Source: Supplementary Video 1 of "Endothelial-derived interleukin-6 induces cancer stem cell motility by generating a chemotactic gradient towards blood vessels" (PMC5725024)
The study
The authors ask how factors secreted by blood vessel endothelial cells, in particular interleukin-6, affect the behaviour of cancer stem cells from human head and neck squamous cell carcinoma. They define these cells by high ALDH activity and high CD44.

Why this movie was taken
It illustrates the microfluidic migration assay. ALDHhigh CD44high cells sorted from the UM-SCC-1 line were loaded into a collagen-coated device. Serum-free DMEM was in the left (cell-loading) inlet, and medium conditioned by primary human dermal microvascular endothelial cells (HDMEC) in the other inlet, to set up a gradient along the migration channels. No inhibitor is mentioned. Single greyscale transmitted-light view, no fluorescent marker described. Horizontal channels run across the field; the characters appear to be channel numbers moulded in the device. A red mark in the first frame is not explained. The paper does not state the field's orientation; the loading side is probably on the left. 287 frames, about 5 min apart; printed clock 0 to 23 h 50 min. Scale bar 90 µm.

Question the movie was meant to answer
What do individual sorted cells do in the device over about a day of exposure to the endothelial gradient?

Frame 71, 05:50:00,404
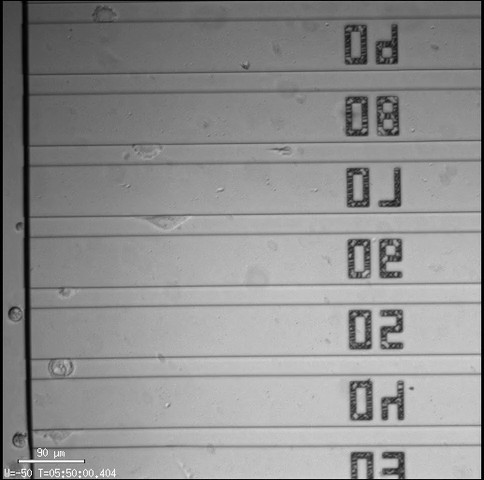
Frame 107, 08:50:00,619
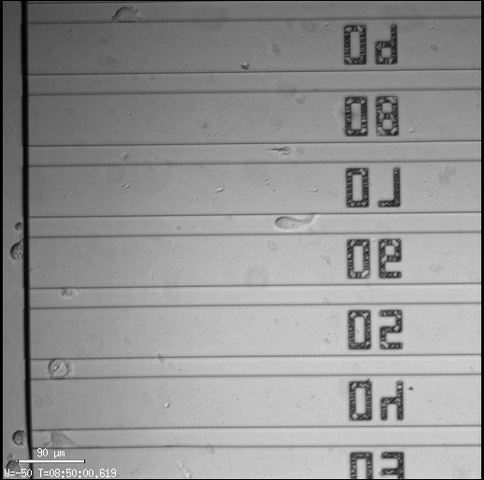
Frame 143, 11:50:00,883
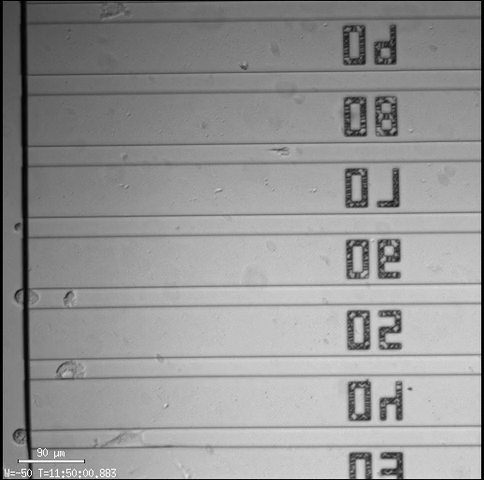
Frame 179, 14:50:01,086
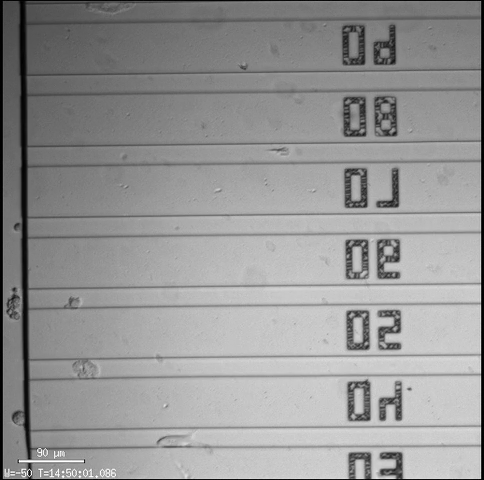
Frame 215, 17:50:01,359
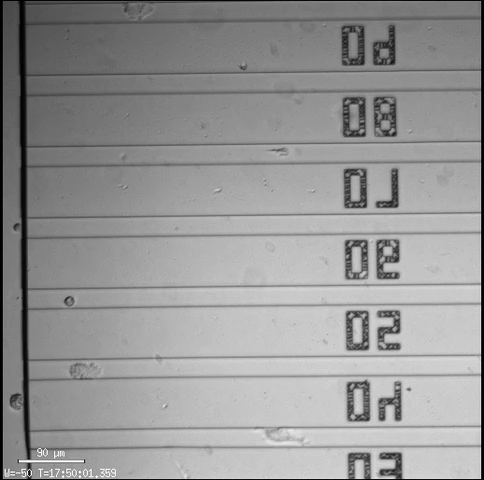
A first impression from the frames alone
Detached or dying bodies move opposite to crawling cells: possible upstream migration instead of, or with, chemotaxis. Seen: in channels, the 08-07 body goes about 150 µm toward the loading chamber in five minutes and the 06-05 sphere slips about 10 µm the same way before vanishing, while crawling cells make net progress the other way. Along the chamber wall, the 06-05 cluster and the cluster near 04 shift toward the low-numbered channels, whereas the intact cell near 04 had crept the other way for hours before it broke up. Established: tumour cells in other systems can orient to flow. Inference: slow flow from the conditioned side would distort the diffusion gradient, deliver factors by convection, and give attached cells an upstream cue, so inward migration could be partly rheotaxis. Only a few bodies support this, and another intact chamber cell moved both ways along the wall.

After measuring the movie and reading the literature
Debris hints at liquid flow in migration chip
In one movie of a chip that tests whether cancer cells follow a chemical gradient, five late pieces of debris in the loading chamber drifted the same way and one dead cell was swept back out of its channel, so the fluid was probably not fully still, but nothing shows that living cells steered by flow.

The decisive tests, beads in the channels and reversed reservoir heights, cannot be run on this single movie, so flow is inferred and its effect on living cells is untested.

The movements themselves are real. After drift correction, the rounded cell in the 08-07 channel sits still for ten frames, then moves 109 px, about 149 µm, toward the loading chamber between frames 93 and 94, and is gone at 95. No stage, focus or brightness change accompanies it. The 06-05 sphere slips about 8 µm the same way at frame 228 while changing texture, then vanishes. So one of two lost channel bodies makes a large move. In the chamber, five of five detached debris items travel toward the low-numbered channels, but they come from three sources and only at frames 196-239. A streak beside the 08-07 mouth at frame 94 may be a moving fragment; its direction cannot be read.

Several measurements go the other way. The 05 cluster first spread about 20 µm upward as it broke up. The 06-05 body slid back and forth near its channel mouth early on and, once shrunken, crept about 19 µm away from the chamber over ten hours. The granular 05-04 body was never carried out. Steady leftward flow in all channels is therefore unlikely; one transient or local movement in 08-07 fits better.

Residual flow is unsurprising. The group's related chip is filled by gravity from open inlets, with deliberately unequal loading volumes, and these runs went 24 h without replenishment. By my estimate a level difference of micrometres could drive 0.5 µm/s, enough to reshape the gradient if it lasted.

Upstream migration is not supported. Cells start at the left end, so net progress is rightward whatever the cue. Two of six channel cells crossed most of the field; the top cell turned back at about frame 94 and stalled for hours; two intact chamber cells gave no consistent direction. In direct tests, flow turned cells upstream only in tight channels, not in 20 x 10 µm ones (PMC11495937). The paper's control medium gave shorter UM-SCC-22B migration, though the UM-SCC-1 comparison is not significant, and equal filling heights are not stated in the Methods passage.

Neither Figure 4, Supplementary Fig. 3 nor the passages read mention flow or debris. What remains is modest: debris serves as a rough flow tracer, and in this movie it says the liquid was probably not perfectly still.

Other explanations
1. Steady leftward channel flow plus rheotaxis. For: the 08-07 direction is opposite to crawling. Against: no flow reading in any channel holding a crawling cell; the shrunken 06-05 body crept right for about 10 h and the 05-04 body was not carried left; 20 x 10 µm moderately confined cells did not turn upstream under far stronger flow (PMC11495937), and channels here look about 27 µm wide. About 5%. 
2. Short pulse or pressure jolt at frames 93-95. For: the only channel expulsion and the only such streak share frame 94, and the top cell turns back at about that time. Against: the streak may be a fragment of the same body leaving the mouth; 06-05, 05-04 and 07-06 did not jump; no stage movement. About 30% for the 08-07 event. 
3. Recoil or blebbing of the body. For: may explain the 8 µm slip in 06-05 and the first upward spread of the 05 cluster. Against: 149 µm in 5 min is far beyond recoil of a roughly 35 µm body. About 5% for 08-07, about 50% for 06-05. 
4. Gravity or tilt moving settled debris. For: chamber drift is slow and intermittent. Against: travel along the channel needs a second tilt direction. About 15% for the chamber. 
5. Drift, splice or focus artefact: excluded.

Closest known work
Nearest: PMC11495937 (opened). Fluid forces turn tightly (10 x 3 µm) but not moderately (20 x 10 µm) confined tumour cells upstream, less often when they sense a chemical gradient. Same: cells in collagen-coated channels. Differs: imposed, measured pressures of 24-160 Pa; its moderate case argues against rheotaxis here. 
PMC4435023 (opened): the group's single-cell migration chip, probably the cited platform (reference list not retrieved). Unequal loading volumes (100 and 80 µL) drive weak rightward flow; then 100 µL each side, a measured linear gradient, and no directional migration without attractant. Differs: no debris or residual flow during the run in the passages read; channels 40 x 10 µm. 
PMC10995429 (opened): model of tumour cells going up or down slow interstitial flow, after Polacheck 2011. 
PMC3445465 (abstract only): pressure-driven convection alters solute near tumour aggregates. 
PMC7231302 (abstract only): flow-free gradient chambers. 
Left as new: only that debris in this particular published movie reports residual flow; the principle is ordinary.

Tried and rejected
Single-frame transient search: mostly edges of known cells, plus a red cursor mark at frame 34; it did find the frame-94 body and streak, its positive control. Kymographs of six channels show one fast body only; the 09-08 channel was not kymographed. First crops for the 06-05 sphere and 04 cluster missed or cut them and were redone. Tracker values at x about 465 and about 400 (late top cell), and the 67 µm/h late fit, are noise and not used. Early chamber debris (frames 1-33) could not be measured: bright early frames merge objects in the segmentation, and the early 05-04 and 08-07 positions there are unreliable. Wall-cell test against chamber drift: n = 2, no conclusion. Searches for an open paper using debris to expose residual flow in a chemotaxis chip found none.

